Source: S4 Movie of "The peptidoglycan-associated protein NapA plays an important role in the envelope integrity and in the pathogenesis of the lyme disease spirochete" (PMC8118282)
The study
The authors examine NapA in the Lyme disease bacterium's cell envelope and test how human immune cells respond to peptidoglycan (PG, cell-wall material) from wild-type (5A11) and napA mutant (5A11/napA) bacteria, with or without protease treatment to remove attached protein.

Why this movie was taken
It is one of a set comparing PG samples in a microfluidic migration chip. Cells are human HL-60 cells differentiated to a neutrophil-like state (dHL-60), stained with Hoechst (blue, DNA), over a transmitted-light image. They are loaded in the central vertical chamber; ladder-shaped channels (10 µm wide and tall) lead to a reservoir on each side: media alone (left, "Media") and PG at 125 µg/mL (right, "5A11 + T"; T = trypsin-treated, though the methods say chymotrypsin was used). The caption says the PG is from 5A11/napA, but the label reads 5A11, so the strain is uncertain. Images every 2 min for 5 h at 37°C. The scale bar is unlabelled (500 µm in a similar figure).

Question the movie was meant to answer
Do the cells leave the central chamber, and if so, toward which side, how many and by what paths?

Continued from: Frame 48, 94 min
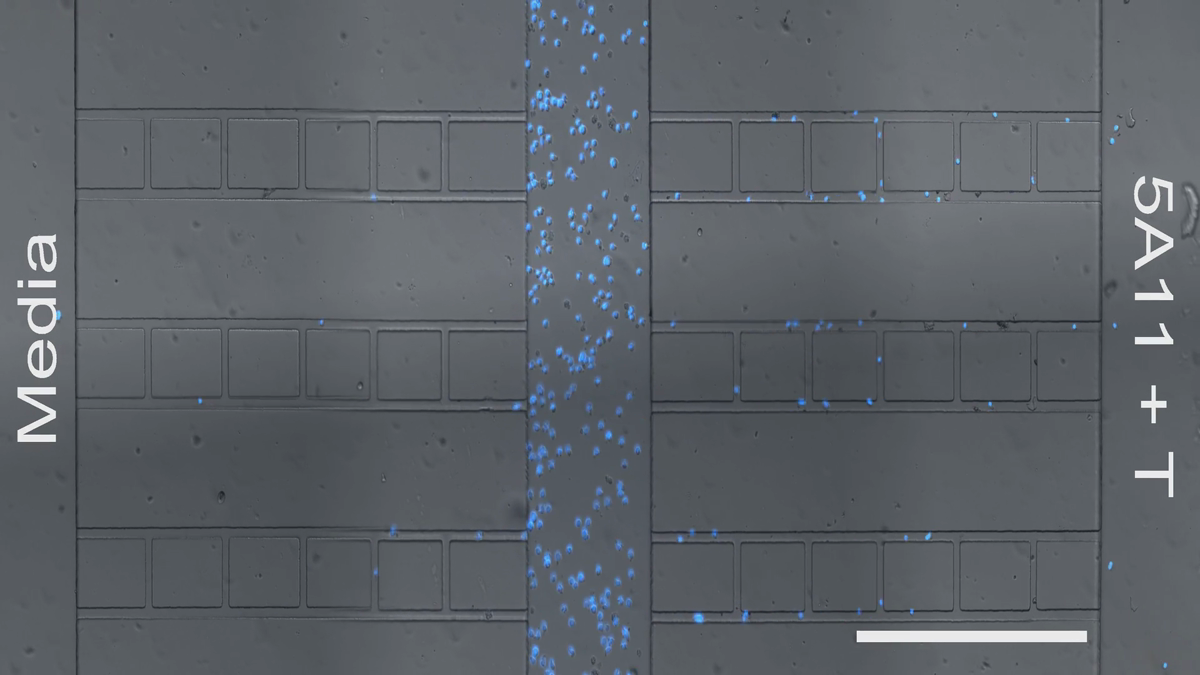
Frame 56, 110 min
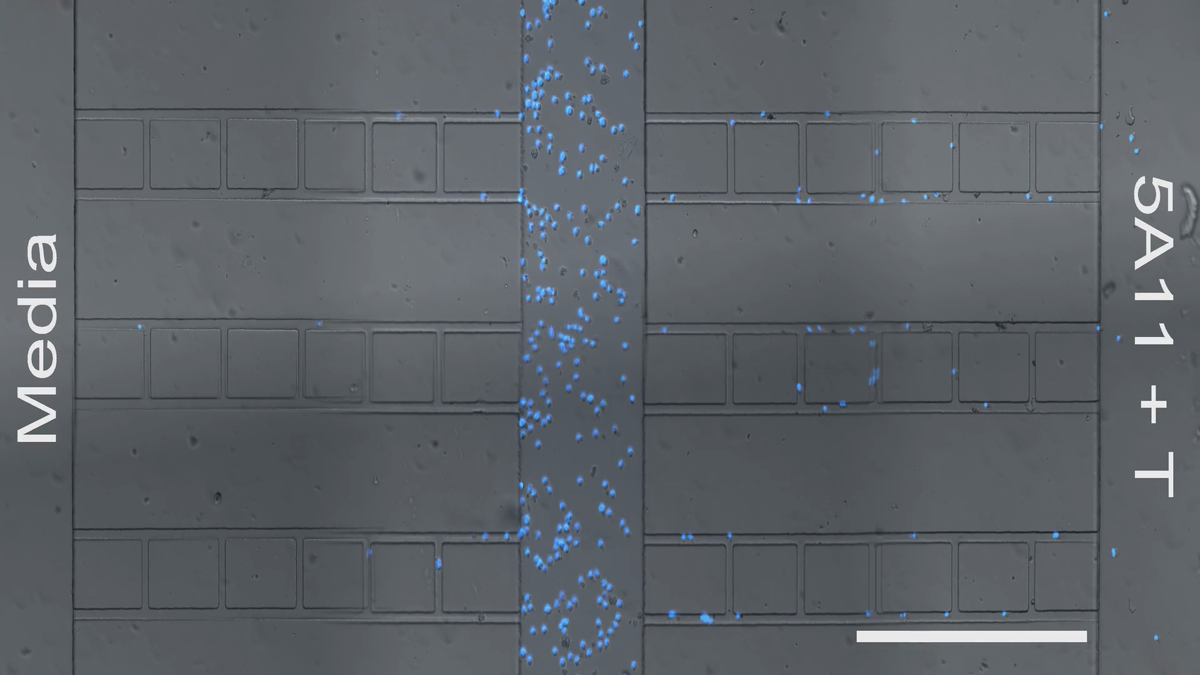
The dHL-60 cells on the media side have not given up outward movement, so I read too much into their joint retreat at 94 min. The middle-ladder runner resumed outward, got most of the way across and climbed the outermost rung. An upper-ladder cell backed up to the innermost rung, climbed it and crawled outward again. With new upper-ladder entries, media channels hold about nine cells. Such reversals fit wandering with a weak directional bias, or a fluctuating signal, better than a firm pull back.

Toward PG, occupancy holds near 45. An upper-ladder cell has emerged and a middle-ladder cell sits at the exit, after slipping back once. The lower-ladder leader covers over a quarter of its channel, while groups behind creep: the middle ladder's upper-rail train advances slightly and cells collect in its third rung, farther out than before. A lower-ladder clump near the chamber barely moves, so motility varies between cells. Compared with the start, fewer cells lie along the chamber's PG-side wall and more along the opposite one. The chamber total has fallen only slightly, so sideways drift within the chamber explains this at least as well as departure of nearby responders.

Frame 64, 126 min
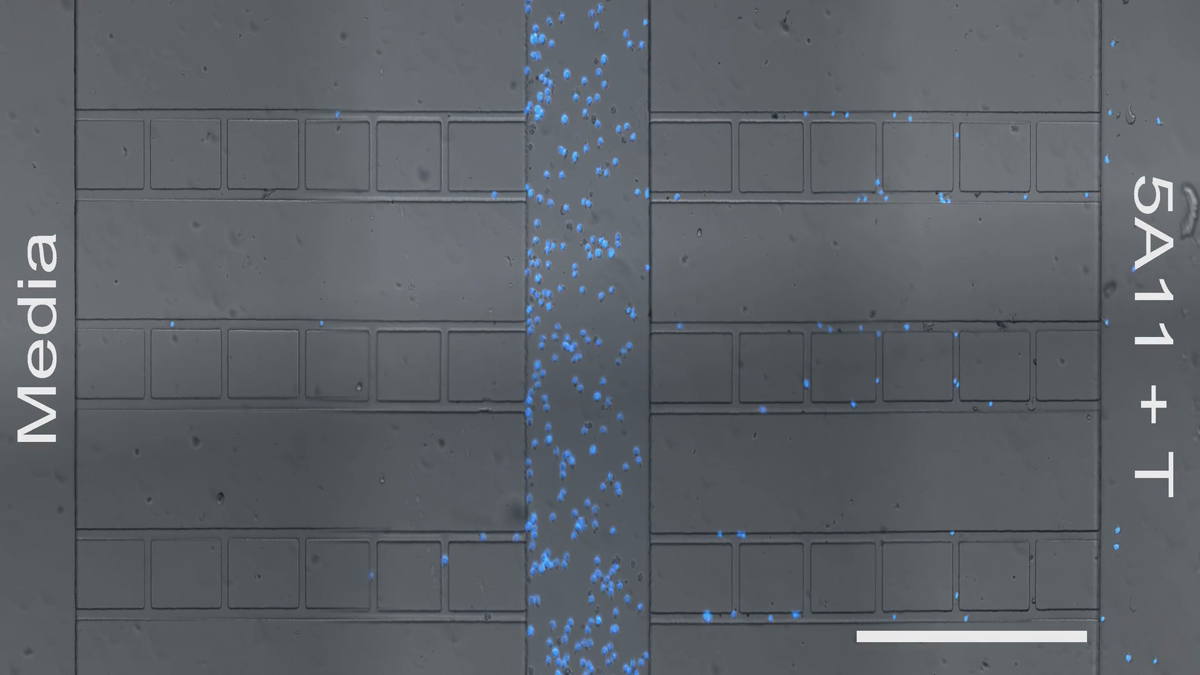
The dHL-60 cells now separate more by persistence than by entry. On the media side, outward migration largely stalls: the middle-ladder leader falls back from the outermost rung, the upper-ladder runner advances until about 118 min and then stops, and several others barely move. About eight remain there. These stalls fit weak guidance, though some cells may simply be losing polarity.

Toward PG, channel occupancy holds in the low-to-mid 40s while cells leave at the far end. The lower-ladder leader emerges by about 116 min, and another cell from that ladder is just at the exit. Exits without a fall in occupancy suggest slow replacement from the chamber.

The upper-ladder gathering has shifted outward, from the second rung's foot to the third and fourth, whereas the middle ladder's third-rung group thins. This keeps brief relay recruitment plausible, but junction crowding remains possible. The lower-ladder clump I described as barely moving is now shedding cells outward, so it was only partly immobile. Meanwhile, one middle-ladder cell crawls back past the second rung, showing that the PG-side bias is still probabilistic.

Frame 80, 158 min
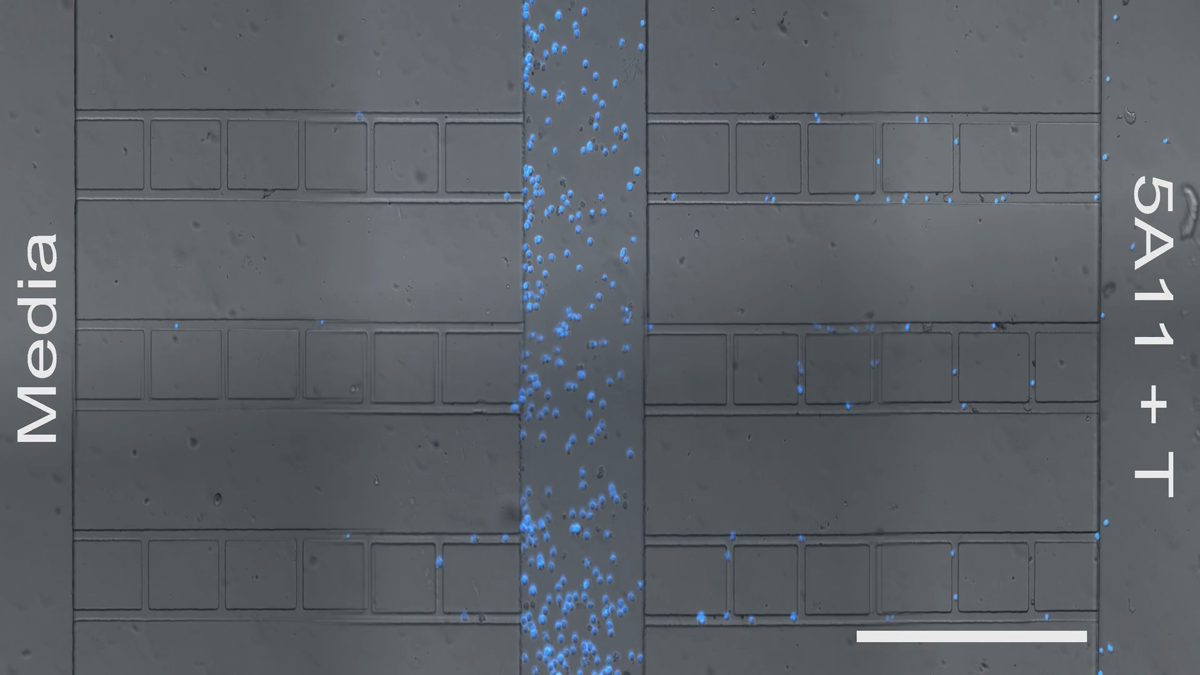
The dHL-60 population is slowing, and PG-side cells mostly redistribute within their channels. Occupancy stays in the low-to-mid 40s toward PG and about 9–10 toward media. The upper-ladder gatherings have dispersed into a string along the lower rail, its lead cell at the exit, which again suggests brief recruitment or crowding rather than a stable swarm.

One middle-ladder cell shows local regrouping: it climbs the first rung, follows the upper rail, then descends the second rung by about 148 min and stops beside a resident cell, through short-range attraction or chance routing. Another slips steadily back to the chamber mouth. The lower-ladder clump has nearly stalled, so its outward shedding did not continue.

Crossing into PG is not final. The cell at the lower-ladder exit emerges by about 128 min and another crawls to almost nine-tenths across, but by 156–158 min one of two cells resting in the reservoir beside that ladder slips back into its upper rail.

Media-side cells also barely move, though one lower-ladder cell probably climbed a rung and crept outward. Cells in the study's media-only chip slow over the same period with no PG gradient at all. A general loss of motility, perhaps from fading cell health or handling and imaging stress, therefore explains the slowdown better than a fading gradient or desensitization to PG.

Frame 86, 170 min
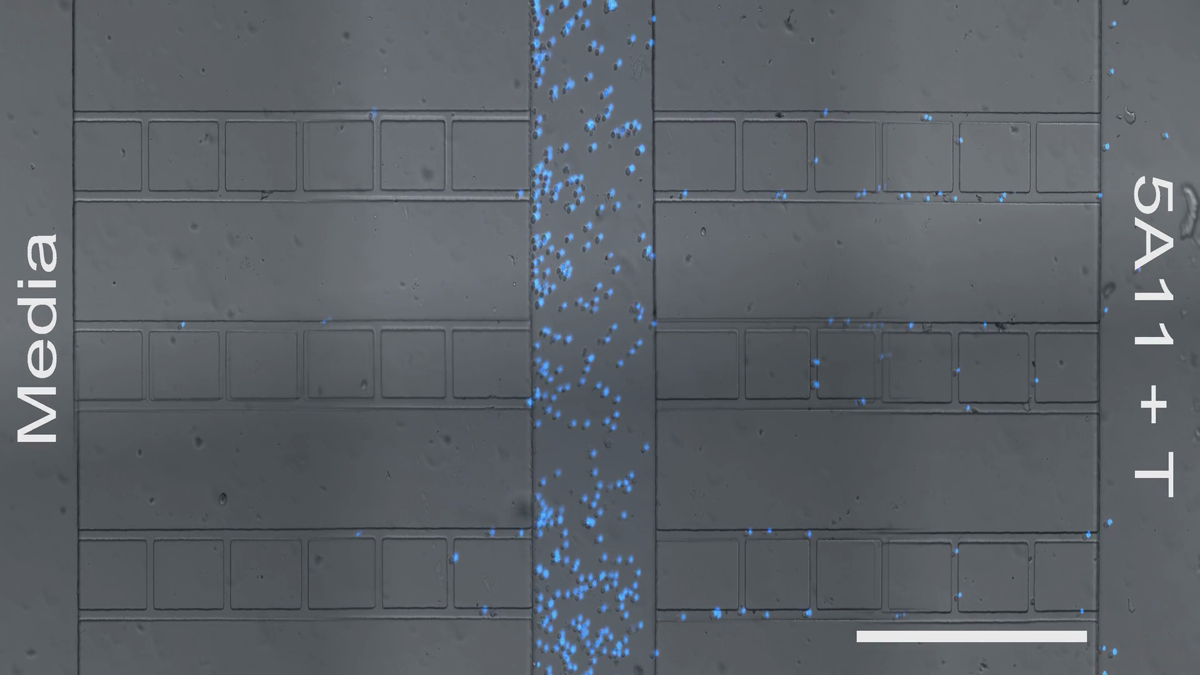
The dHL-60 population is now mostly holding position. Once a shift of the field is discounted, most channel cells on both sides gain or lose little ground, so the slowdown continues. Occupancy stays in the mid 40s toward PG and about ten toward media. I see no clear new exit, though one lower-ladder cell crawls along the lower rail almost to the reservoir.

On that ladder's upper rail, the cell that slipped in from the reservoir is now clearly inside and moving steadily toward the chamber, so arrival at PG does not hold every cell there. Near the first rung, a waiting cell climbs back by about 166–168 min and moves outward with a neighbour, and another newly enters the lower rail behind the stalled clump. One middle-ladder cell slips back slightly along the upper rail. Motility is therefore not lost everywhere, but these movers are exceptions. The media-only chip quietens on the same schedule, so a general decline is likelier than loss of PG guidance alone.

Many cells in the central chamber merely jostle, and a dense group remains along the media-side wall. These may be poor responders, or may simply have drifted there, since chamber cells in the media-only chip also collect along one wall.

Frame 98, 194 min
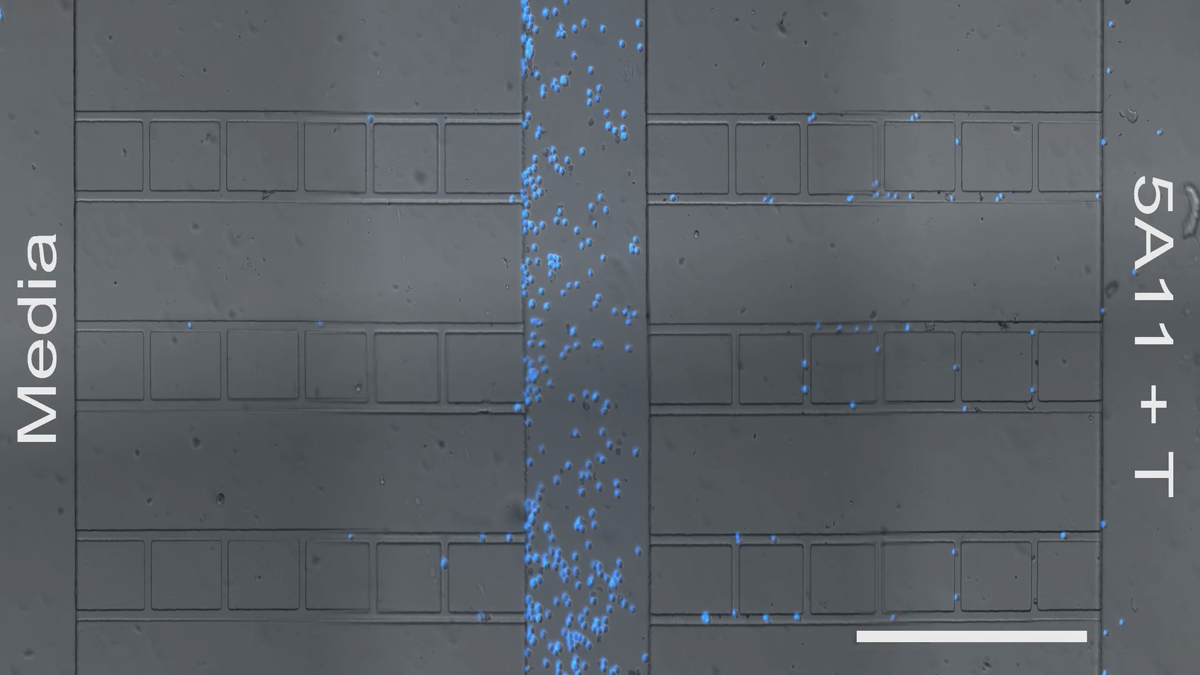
The dHL-60 population has nearly stopped making net progress, yet some channel cells still explore. Occupancy is about the same, in the low 40s toward PG and about ten toward media. The one new exit is the lower-ladder crawler, which reaches the PG reservoir by about 174–176 min. Media-side cells hardly change place once drift of the field is allowed for.

PG-side movement is short and goes both ways. In the middle ladder, one upper-rail cell creeps outward to the last rung, far more slowly than the early leaders. In the lower ladder, the cell that re-entered from the reservoir keeps slipping inward, and one of the pair I described moving outward at 170 min reverses to the first rung, dips in by about 186 min and climbs back. The new follower there reaches the stalled clump by about 174 min; it or a clump member then moves on and joins a cell farther out by about 184 min.

Motility is fading rather than gone. Only about 3% of steps by channel cells now reach a speed that about 80% reached in the first half hour, and the media-only chip shows the same fall. A flattened PG gradient is therefore not needed to explain it; declining health or another chip-wide cause is likelier. The early bias survives mainly as where cells have settled.

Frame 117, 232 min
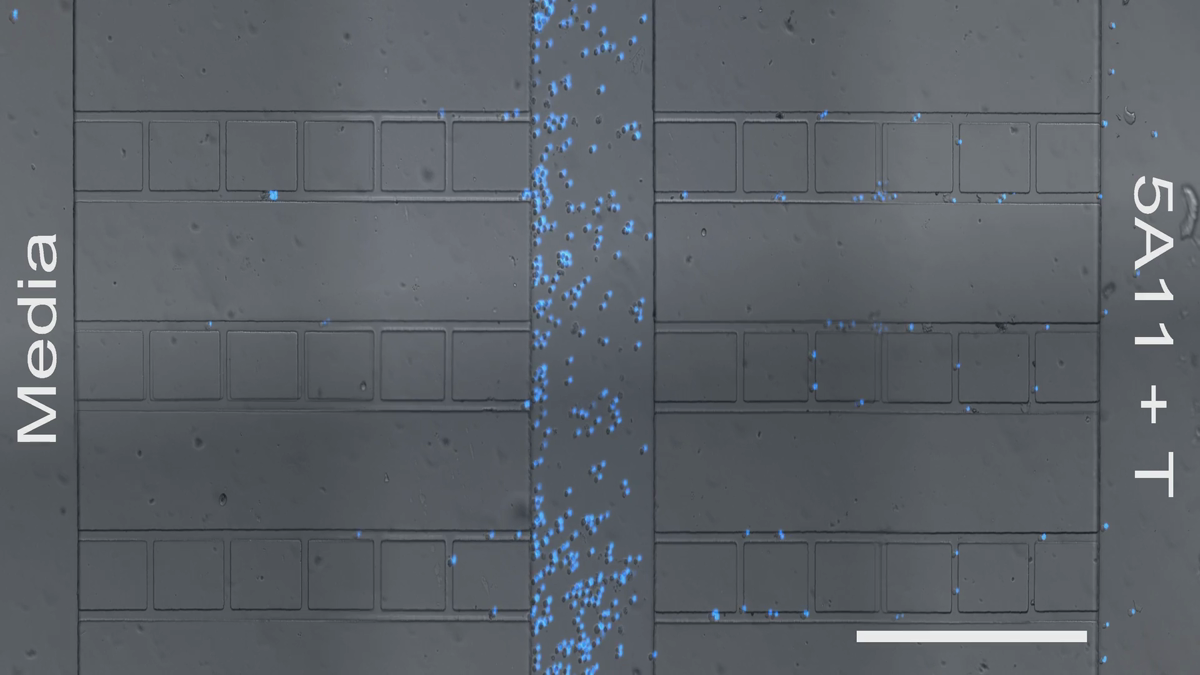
One dHL-60 cell has broken the general lull by running toward plain medium, so fast motility remains possible without attraction to PG. An unusually large, bright Hoechst body, perhaps a polyploid cell or tight doublet, enters the upper media ladder by 206 min. It descends the innermost rung by about 212–220 min, then crawls outward to over halfway, briefly near the early leaders' pace before slowing. An upper-rail neighbour retreats toward the chamber after about 212 min; these opposite moves argue against flow within this ladder.

The run shows that conditions in the chip still permit fast crawling, but it is an exception. Nearly all other channel cells are almost still, as they are in the media-only chip, so a general decline in motility remains the best explanation for the lull. Two more cells enter behind the large body but stay near the mouth, bringing media channels to about 12–13.

PG-side occupancy stays near the low 40s, with little net progress and no clear exit. A middle-ladder cell creeps past the last rung to about nine-tenths across, then starts back. The lower-ladder cell that re-entered from the reservoir slips farther inward, then stalls.

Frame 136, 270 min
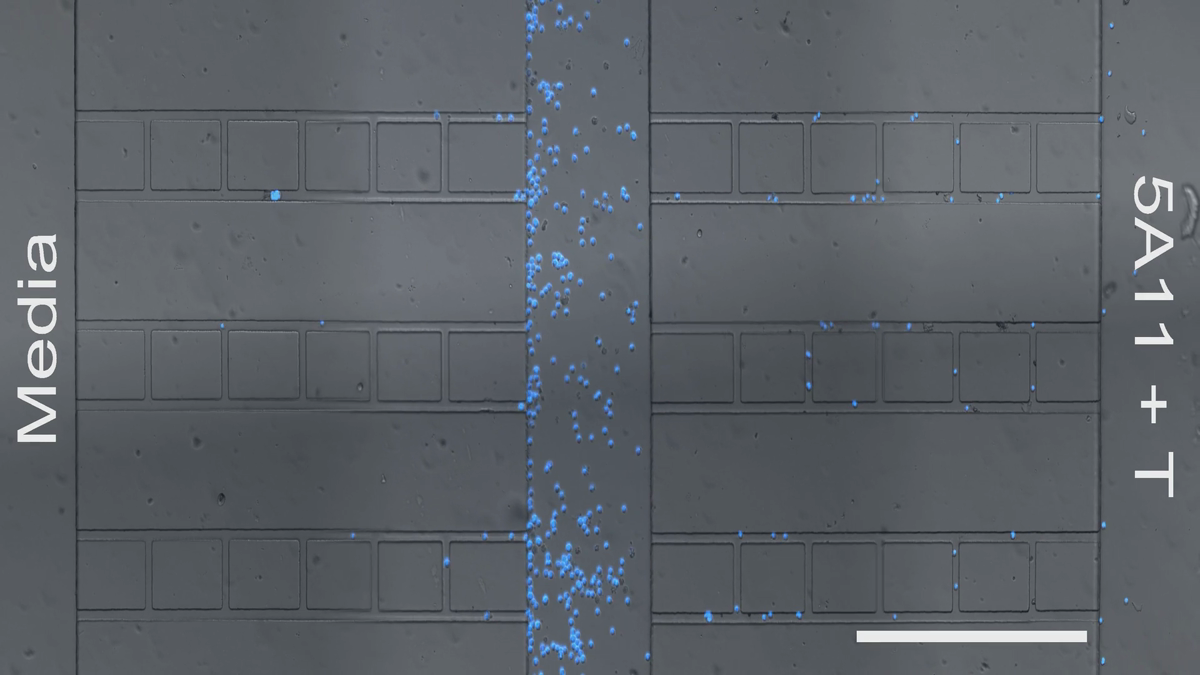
The dHL-60 population remains stalled, and the few clear channel movements now run back toward the central chamber from both sides. The lower-ladder cell that re-entered from the PG reservoir did not stay stalled as I last described: it slips steadily inward, at under 2 µm/min even if the bar is 500 µm. The middle-ladder cell near the last rung also loses ground, as does the leading media-side cell in that ladder. These opposite directions argue against a single flow across the chip. Wandering should carry some cells outward too, yet none clearly goes, so slow inflow from both reservoirs or a signal from the crowded chamber fits better. The other PG chips in the set show the same late inward creep, which favours a chip-wide cause.

The large Hoechst body stops just past halfway toward media, so its run was a burst rather than sustained migration. Occupancy stays in the low 40s toward PG and near 12 toward media, without a clear new exit.

Chamber cells keep shifting locally, and many still line the media-side wall, but almost none newly commit to channels. They are probably poor responders, no longer motile, or simply loosely attached and drifting.

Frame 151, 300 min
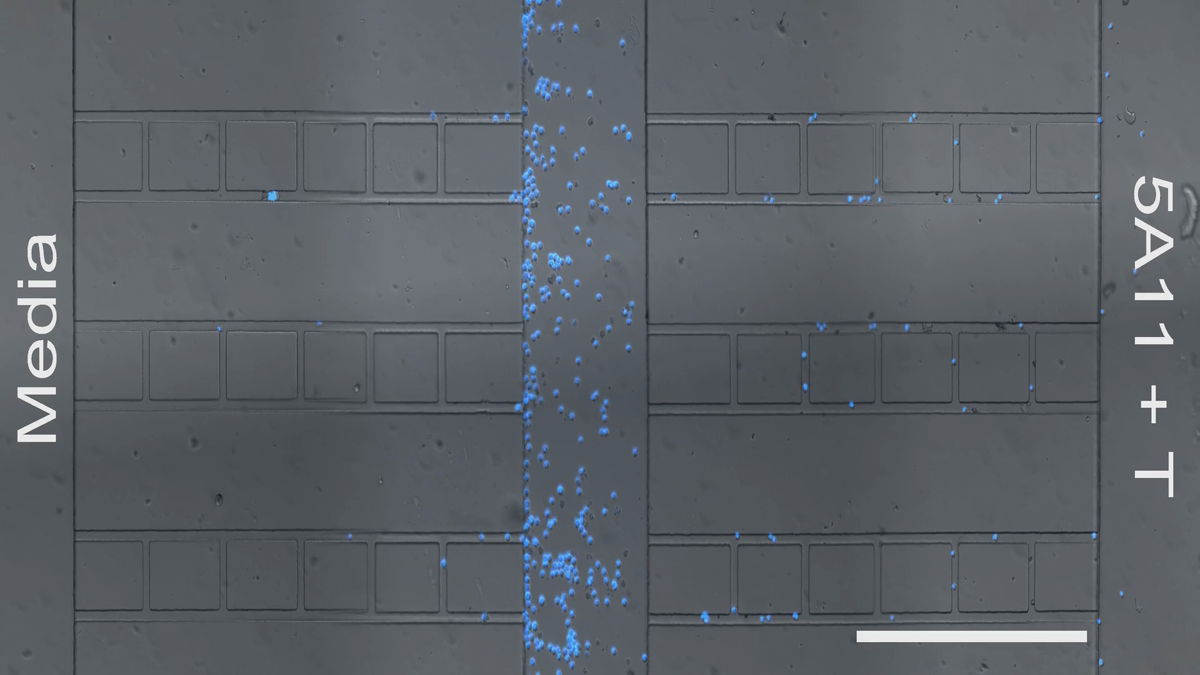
The dHL-60 population ends the movie largely settled, with just over 40 cells in the PG channels against 12 or 13 toward media, and no clear new entry from the chamber. Once field drift is discounted, media-side cells hold position, including the large Hoechst body.

The remaining channel movement is toward the chamber. The retreating lower-ladder cell on the PG side slows to roughly 1 µm/min, and a middle-ladder cell slips back slightly. At about 284–290 min another cell slides from the PG reservoir wall into the same lower-ladder rail, the second to do so, which shows that crossing is reversible. Modelled gradients in a similar chip last 10 h (PMC6422936), and the media-only chip stalls just as fully, so lost motility explains this ending better than a vanished gradient.

Chamber cells still rearrange locally, and some near the lower ladders gather into a tighter clump, through adhesion, local signals or passive drift.

Overall, cells left both ways but mainly toward PG, and early. The media-only chip never holds more than about a dozen cells per side, so the PG side is a clear excess and the media side is near spontaneous exit. This supports attraction to PG or to PG-induced signals, but with the strain uncertain it says nothing about NapA.

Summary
The dHL-60 cells behave as individually polarized crawlers whose choice of channel and persistence are biased toward PG, probably by receptor-guided actin and myosin motility. At 0 min nearly all are in the central chamber. They leave on both sides by 12 min, and the PG side leads clearly by 24 min. PG channels hold just over 30 cells at 36 min and about 45 at 88–94 min, against 9–11 and 7–8 toward media. The first cells reach the PG reservoir by 52–54 min, and one reaches media at 62–64 min. Its speed, and equally fast cells in the study's media-only chip, show that PG biases direction and persistence more than speed. Cells turn at rungs, reverse and group briefly at junctions. From about 126–158 min net progress fades on both sides, though one cell still exits toward PG at 174–176 min and one runs toward media at 206–232 min. At 300 min just over 40 cells remain in PG channels and 12–13 toward media. The media-only chip stalls on the same schedule, so a general loss of motility is the likeliest cause, rather than a flattened gradient or desensitization to PG.

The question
Yes, the cells leave, mainly toward PG: roughly three to one by 36 min, about six to one in the channels at 94 min, and just over three to one at 300 min. Several reach the PG reservoir, against one clear media exit, but cells from ladders outside the view prevent an exact total. Most of the population never leaves the chamber. Paths run along the rails, with frequent rung crossings, pauses and reversals. The movie answers side, path and approximate number clearly for this chip (36, 94, 170 and 300 min). The media-only chip holds only about 5–12 cells per side, so exit toward media here is near the spontaneous level and the PG side is a real excess. Each condition is a single movie, so attraction to PG, direct or through cell signals, is supported but not proved. The strain stays open: labels and captions disagree in all four PG movies. By the labels, both 5A11 chips send more cells to the PG side and both napA chips show no such excess; by the captions it is the reverse. This movie alone allows no conclusion about NapA.

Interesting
1. Chamber cells increasingly line the media-side wall, opposite PG (94–300 min). Cells also line one wall in the media-only chip, nearly half of them by the end, and the media-side wall in a PG chip with no exit bias. Departure of PG-side responders is therefore not needed; tilt or slow flow acting on loosely attached cells is likelier. Tracer beads, a levelled chip and swapped reservoirs would test this.

2. PG-side cells gather at rung junctions, then disperse (76–158 min). This could be brief LTB4 relay or crowding. I am fairly sure of the gatherings and unsure of relay. Blocking LTB4 synthesis or its receptor BLT1, and comparing cell densities, would separate these.

3. Migration stalls on both sides after about two hours, and late movers creep toward the chamber. Two cells clearly re-enter the lower PG ladder from the reservoir (156–164 and 284–290 min). The stall occurs in every chip compared, with or without PG, and the inward creep recurs in the other PG chips, which points to fading motility and perhaps weak inflow. A viability dye, less light exposure, tracer beads, and fresh PG or fMLP late in the run would test this.

